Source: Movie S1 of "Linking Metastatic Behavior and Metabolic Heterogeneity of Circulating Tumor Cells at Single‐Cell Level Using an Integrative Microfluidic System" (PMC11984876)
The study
The authors grow spheroids of HCT116 human colon cancer cells on a chip, detach cells from them as models of circulating tumor cells (CTCs), and let these settle for 30 min on a layer of human endothelial cells (HUVEC) in a dish. A semi-open microfluidic chip is lowered over a chosen CTC to apply flow, and the cell is later collected for metabolite measurement by mass spectrometry.

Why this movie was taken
It is an example of how an individual CTC behaves on the HUVEC layer under fluid shear. It is a single bright-field view, with no fluorescence shown. Ultrapure water is injected at 20 µL/min, a simulated shear stress of about 25 to 30 dyne/cm² at the cell. HCT116 cells average about 12 µm across. The printed label reads "Speed:1X"; there is no clock or scale bar. Flow direction, frame interval, and the spheroid layer the cell came from are not stated.

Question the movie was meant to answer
What does a single tumor cell resting on an endothelial layer do, in position and shape, when exposed to flow?

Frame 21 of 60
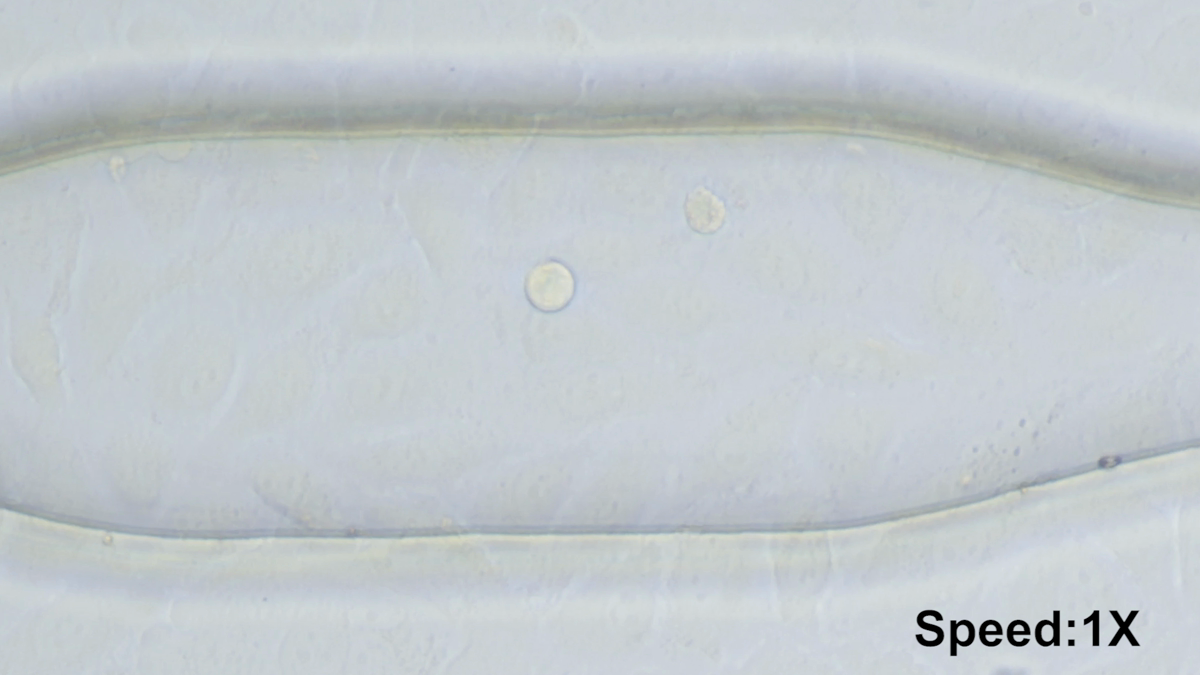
A tumor cell is resting on endothelium as a smooth, nearly perfect sphere, so its actomyosin cortex is probably holding it round and it has not visibly spread. Beneath it the HUVECs form a thin, flat layer, seen as faint oval nuclei and cell borders, much like a vessel lining; the chip walls enclose this patch as an artificial vessel.

In other work, circulating tumor cells are held on endothelium first by fast, weak bonds such as E-selectin with its glycan ligands, then by firmer links through integrins or CD44. Resting HUVECs carry little E-selectin, and 30 min of settling may allow only a small contact. The experiment sets that contact against drag: 25 to 30 dyne/cm² is arterial-level shear, and I estimate a few nanonewtons on a 12 µm sphere. The cell could hold, roll, deform or detach. Ultrapure water adds a second stress, because hypotonic swelling would tighten the membrane and could round the cell independently of shear.

A smaller neighbor has a bumpy, granular outline, which could mean blebbing, injury or a different adhesive state. Neither cell shows a tail or a stretched side, but one frame cannot tell whether flow has begun or how firmly either is attached.

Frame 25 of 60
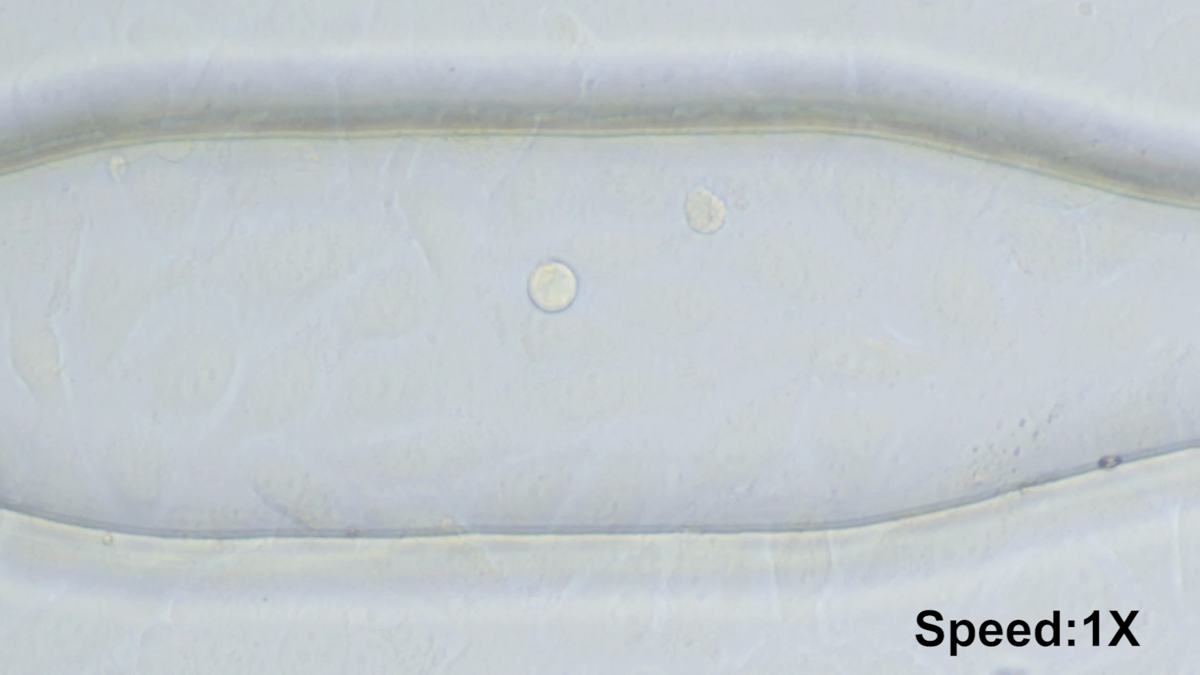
The tumor cell has begun to give way slightly while still held on the endothelium. It creeps toward the tapering end of the chamber, by about a twentieth of its diameter, or roughly 0.7 µm if it is 12 µm across, and the second half of that advance is smaller than the first. The granular neighbor and the HUVEC borders stay put, so this is real movement over the layer rather than stage drift.

An unattached sphere at the stated shear should travel at millimeters per second by my estimate, so under full flow adhesion must be holding this cell back. Its bonds may be stretching as the body tilts over its contact, or breaking at the rear and re-forming ahead in very slow rolling; the mottling inside the cell is almost unchanged, and so small a step would turn it too little to tell. Weaker flow that is still building could look the same. Crawling is unlikely, since no protrusion appears.

The cell stays round without measurable swelling, so its cortex resists the load and any hypotonic effect is not yet visible.

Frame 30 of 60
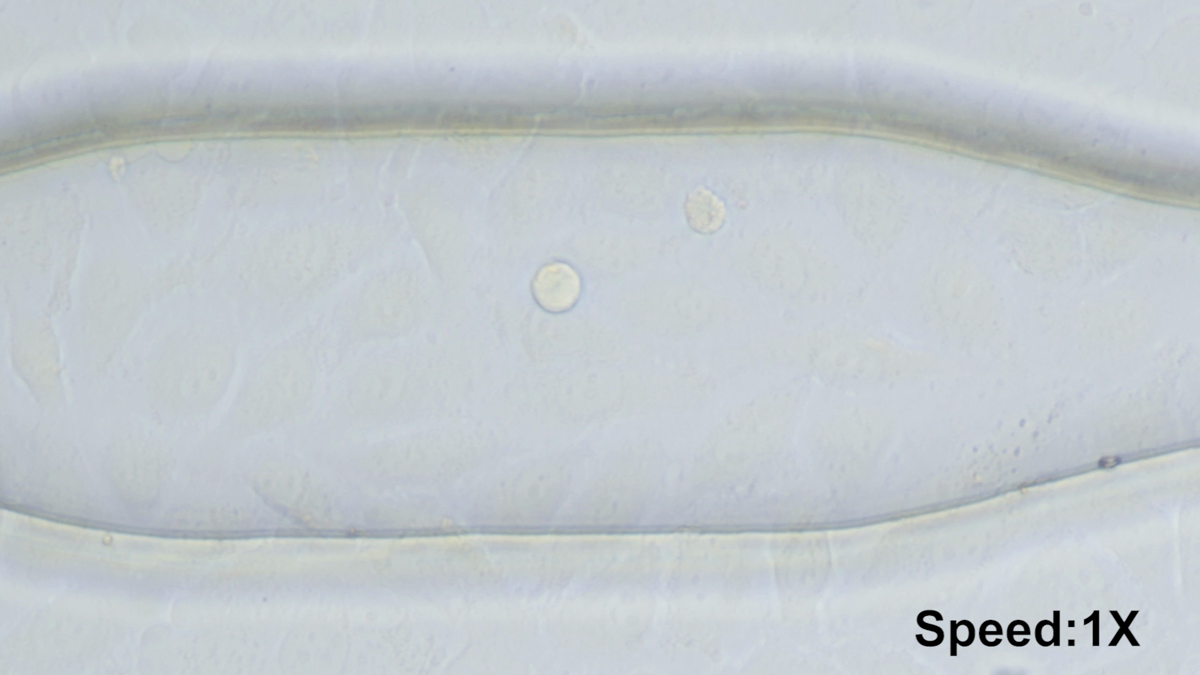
The tumor cell's advance over the endothelium is uneven. It slows almost to a stop, gaining only about 0.15 µm in the first half of this interval, then steps forward at the end by about 7% of its diameter, or roughly 0.9 µm if it is 12 µm across.

A near-stop followed by a step fits a small cluster of adhesive bonds carrying the drag until some fail, letting the cell tip or roll until other bonds or stretched membrane tethers catch it. Simulations of selectin-coated spheres in flow reproduce such stop-and-go motion, with pauses usually held by one loaded bond [PMC2787012]. Pulses or a rise in the injected flow could produce the same step, and no receptor is visible here.

The granular neighbor does not shift, so it is either held more firmly or exposed to less drag. The moving cell remains round and the same size, so the contact is yielding before the cell body, and neither stretching nor osmotic swelling is evident.

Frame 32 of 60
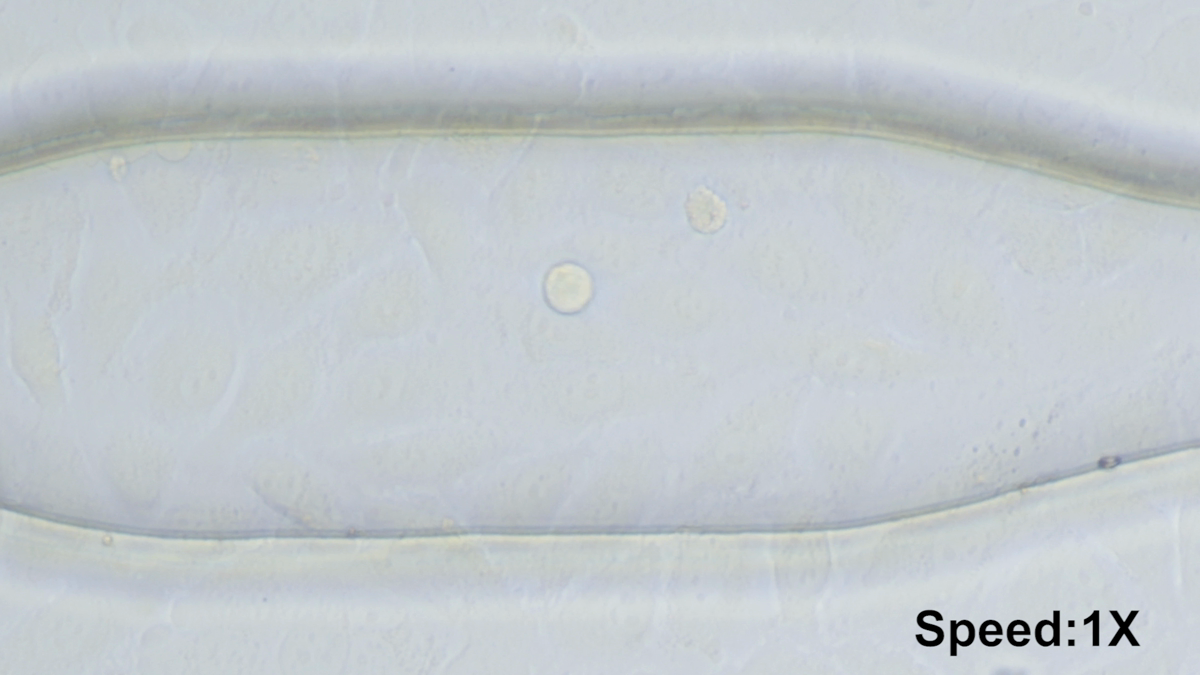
The tumor cell's hold on the endothelium gives way much further in this interval. The cell jumps forward by about a quarter of its diameter, or roughly 3 µm if it is 12 µm across, several times the last step and in the same direction. A longer step suggests that the load-bearing bonds are failing faster than new ones form, since each lost bond shifts its load to those remaining. Rising flow could do the same. So could the water itself, since selectins need calcium [PMC11294169] and ultrapure water dilutes it, though nothing here reports calcium.

The mottling inside the cell also shifts toward the leading side relative to the outline, by roughly a third to a half of the cell's own step. That is the direction in which the upper half of a rolling cell would turn: a 3 µm roll without slip would turn a 12 µm sphere by nearly 30 degrees. The match is loose, so partial sliding or tipping on a tether remains possible.

The cell stays round with no clear swelling, so its cortex still outlasts its adhesions. The granular neighbor shifts barely, if at all, while HUVEC borders stay fixed, so the endothelium itself is not peeling away.

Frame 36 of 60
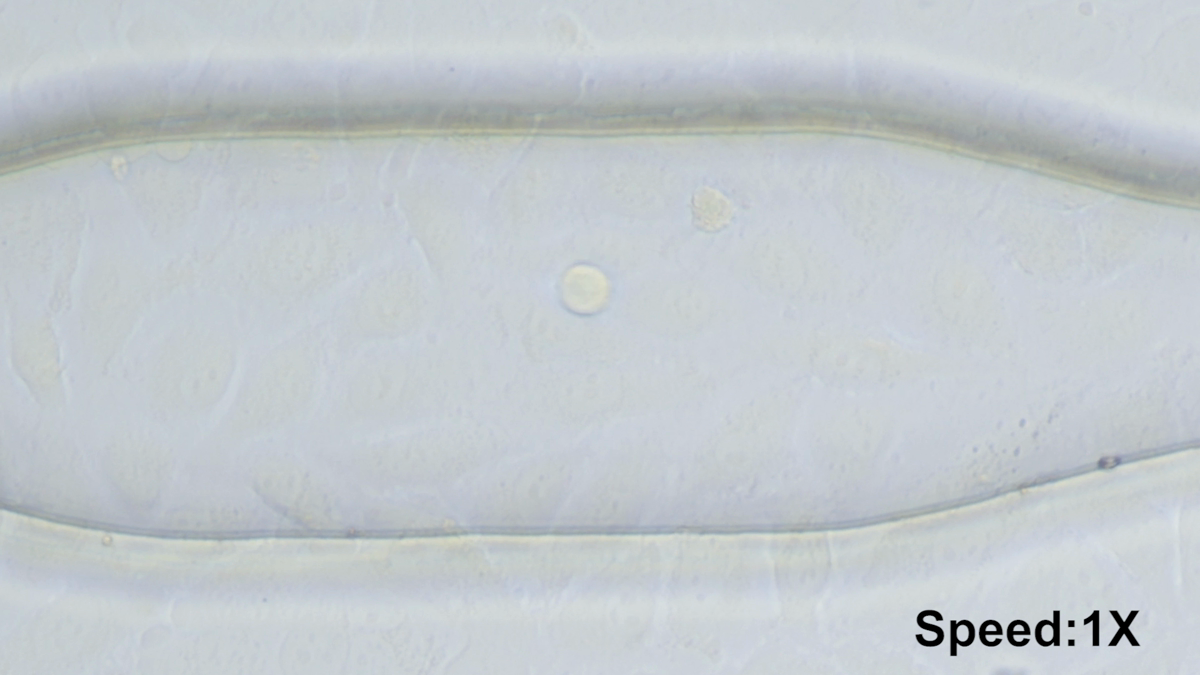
The tumor cell keeps slipping along the endothelium, at a pace close to that of its recent jump and no faster. It moves by about a tenth of its diameter and then nearly a quarter more, about 4 µm in all if it is 12 µm across. The granular neighbor now yields too: it shifts nearly 2 µm the same way while its outline and surface pattern are rearranged, so it has probably tipped or turned over its contact.

Because both cells give way together, a rise in the drag they share now looks more likely than chance bond failure in one cell, although overloaded bonds would still set how far each slips. The neighbor's earlier stillness therefore reflected greater resistance or lower drag, not permanent anchorage.

The tumor cell's dark rim softens on its leading and trailing sides but stays sharp on its flanks, while the HUVEC borders look unchanged. That is the blur of a cell moving during the exposure, and gives no sign that it is lifting off the layer. It remains round and unswollen, and the endothelium stays in place.

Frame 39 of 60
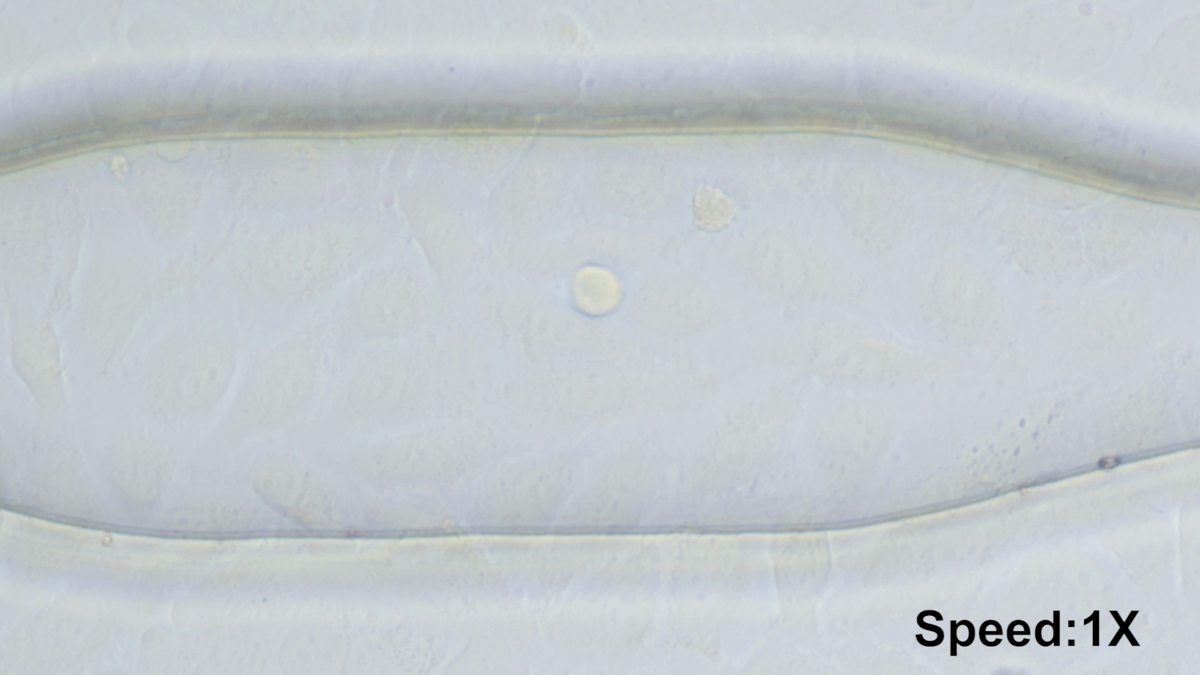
The tumor cell keeps slipping forward along the endothelium while still being held back. It advances by nearly a quarter of its diameter, or about 2.6 µm if it is 12 µm across, at about the same average pace as before, so its release is not accelerating. A fully freed cell should be swept away at the stated shear, so some bonds or tethers probably still catch it.

The cell's internal mottling rearranges, which fits turning over a moving contact, and its leading side becomes slightly uneven. This could be a local bulge or a pull on the contact, and blur along the direction of travel adds to it. The pale zone behind the cell is part of a faint halo that has surrounded it from the start, so it is no evidence of a tether or bleb.

The granular neighbor has stopped moving but keeps the rearranged outline and surface pattern it took on when it slipped, so it has settled on the endothelium in a new posture instead of springing back. Its arrest weakens my case for steadily rising shared drag and points back to differences in adhesion or local flow. The HUVEC layer stays in place, so failure remains confined to the attachments of the cells above it.

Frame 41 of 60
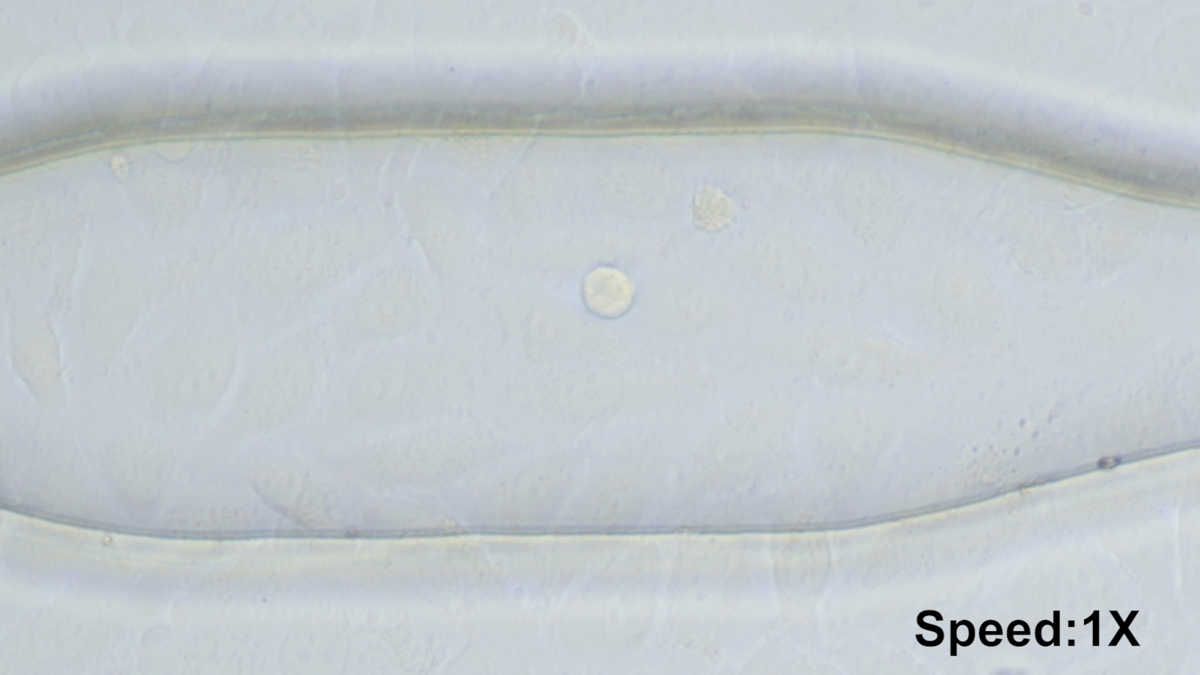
The tumor cell slips again, still held back by the endothelium rather than released. It advances by about a quarter of its diameter, roughly 3 µm if it is 12 µm across, which matches its earlier large steps, so bonds or tethers are probably still catching it after each slip.

The cell's trailing rim sharpens after being blurred, so it was nearly still as this image was taken although it had moved far since the last one. That contrast is better evidence of uneven, slip-and-catch motion than distance alone, though pulsed flow could drive it. The mottling shifts again toward the leading side, as turning would make it. The leading side itself is drawn out into a blunt point with a gap in its dark rim, which may be a bulge of membrane or cytoplasm, or a strained contact seen from above.

Measured across the flow, where motion cannot blur it, the cell is about 2 to 3% wider than at the start. That is too little to separate early osmotic swelling from a change of height.

The neighbor and HUVEC borders hold still.

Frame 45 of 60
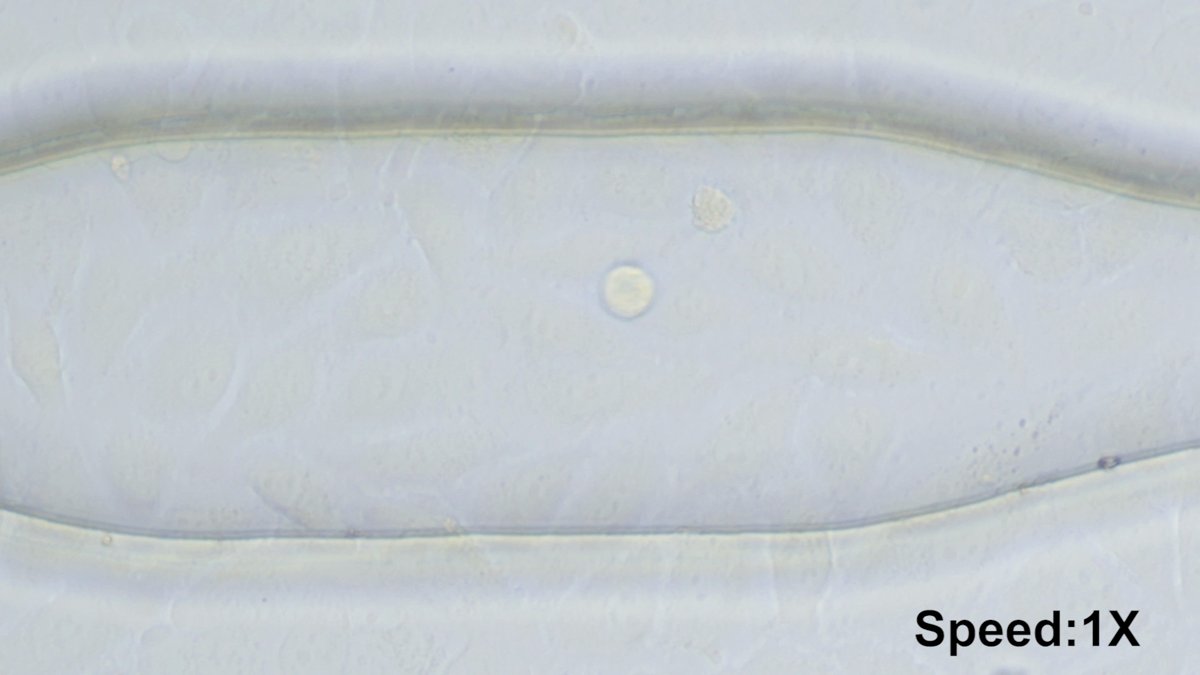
The tumor cell is now probably taking up water while it slips along the endothelium. Measured across the flow, its diameter is about 7% above its starting value, most of that gained in this interval, which for a sphere means roughly a fifth more volume. It also absorbs less blue light, as diluted cytoplasm would, and the HUVEC layer stays equally sharp, so refocusing of the whole view is unlikely; a lift of the cell itself could add to the effect. Ultrapure water would swell a cell this way, and the tumor cells in two companion movies of this study also enlarge while they remain in view. Kidney duct cells in half-diluted buffer swell with a time constant under a second [PMC2809319].

The cell advances by about a tenth of its diameter, then by nearly 30% more, about 4.7 µm in all if it is 12 µm across. Its average pace is near that of recent intervals, so bond loss and recapture are probably still roughly balanced. During the small step the mottling does not turn at all, so that advance was a slide or a tilt, not a roll. The blunt point on the leading side persists through it, then is gone.

The granular neighbor and HUVEC borders stay put, so the two cells still differ in adhesion or local drag.

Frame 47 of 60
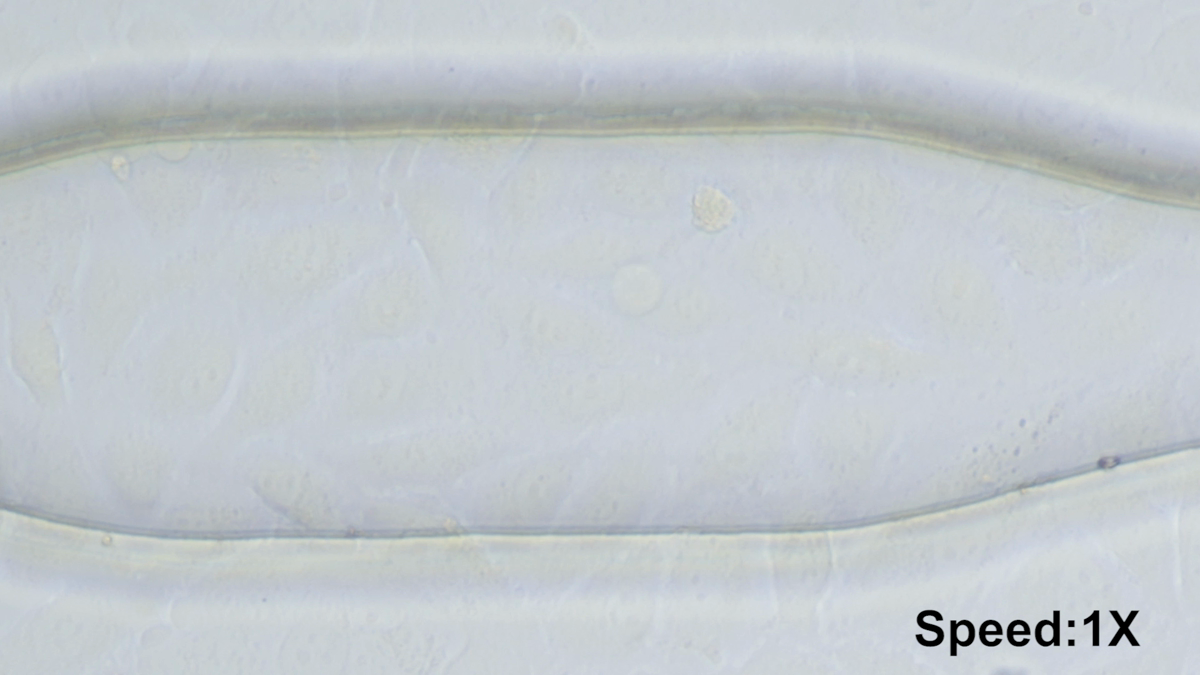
The tumor cell has probably just lost its hold on the endothelium. From one camera image to the next it changes from a bright, refractile sphere to a pale ghost of nearly the same diameter, about 2 µm further along if it is 12 µm across. If it was swept off partway through a long exposure, it would leave just such a faint, full-size imprint of its last resting place, and the motion blur seen in earlier images shows that exposures here are long.

The way the contrast is lost supports this. The bright body and the dark rim fade together, each to roughly 30% of its previous strength, as partial exposure or blended video frames would make them. After lysis I would expect the refractile body to vanish while the membrane outline lasted.

Osmotic rupture remains possible, because the cell had begun to swell and distilled water does burst some cells, at least in hamster ovary cells, where rupture takes a few seconds and leaves a smaller vesicle behind [PMC7750460]. Lifting out of focus is less likely, since the ghost has not broadened. Swelling may also have helped the release by exposing a larger body to drag over the same small contact.

The granular neighbor keeps its contrast and place, and the HUVEC nuclei stay visible.

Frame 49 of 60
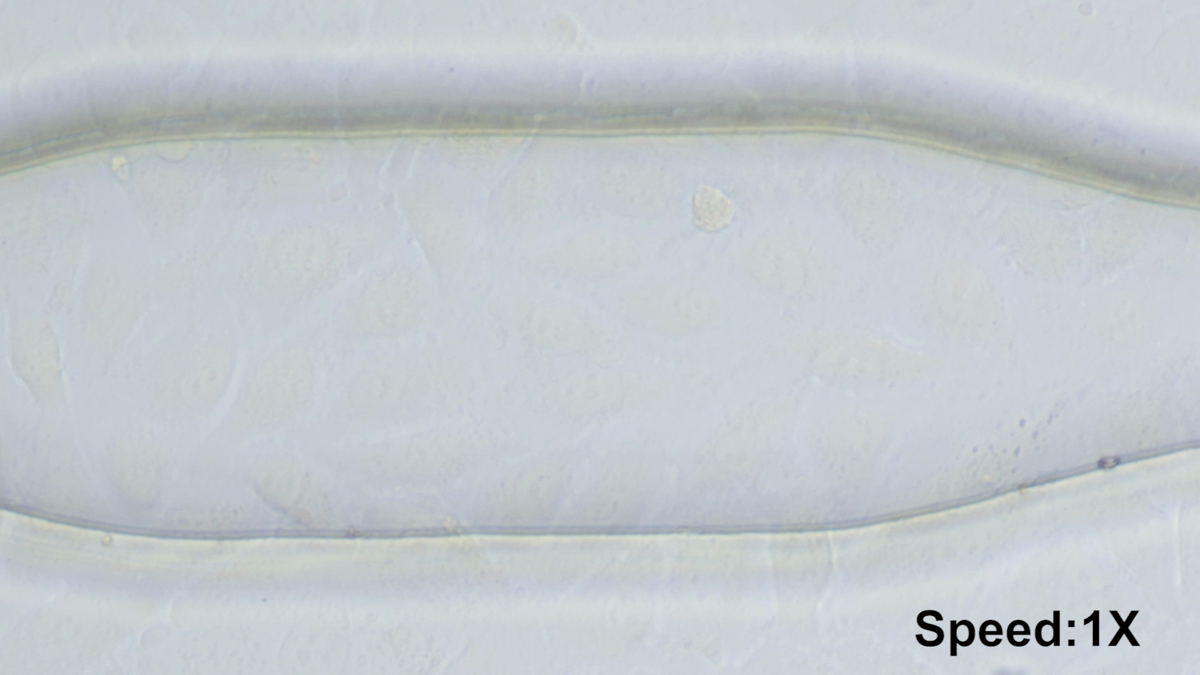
The tumor cell has now lost its hold on the endothelium completely. Its pale imprint, the same camera image shown twice, is gone in the next one, leaving no visible membrane or debris on the HUVECs. The last bonds or tethers probably failed together, each loss overloading the rest until nothing recaptured the cell. At the millimeters per second I estimated for a free sphere, it could cross the remaining 140 µm or so of view within a fraction of a second, so no transit need be caught.

This sudden, clean loss fits an intact cell swept away, with the ghost as the part of one exposure during which it was still there. A burst cell would more likely leave a membrane remnant that drifted or faded over several images. Osmotic rupture followed by immediate washout is not excluded.

The endothelium where the cell rested shows no visible gap, so its contact failed before the layer did. The granular neighbor stays attached, which again suggests stronger adhesion or lower local drag.

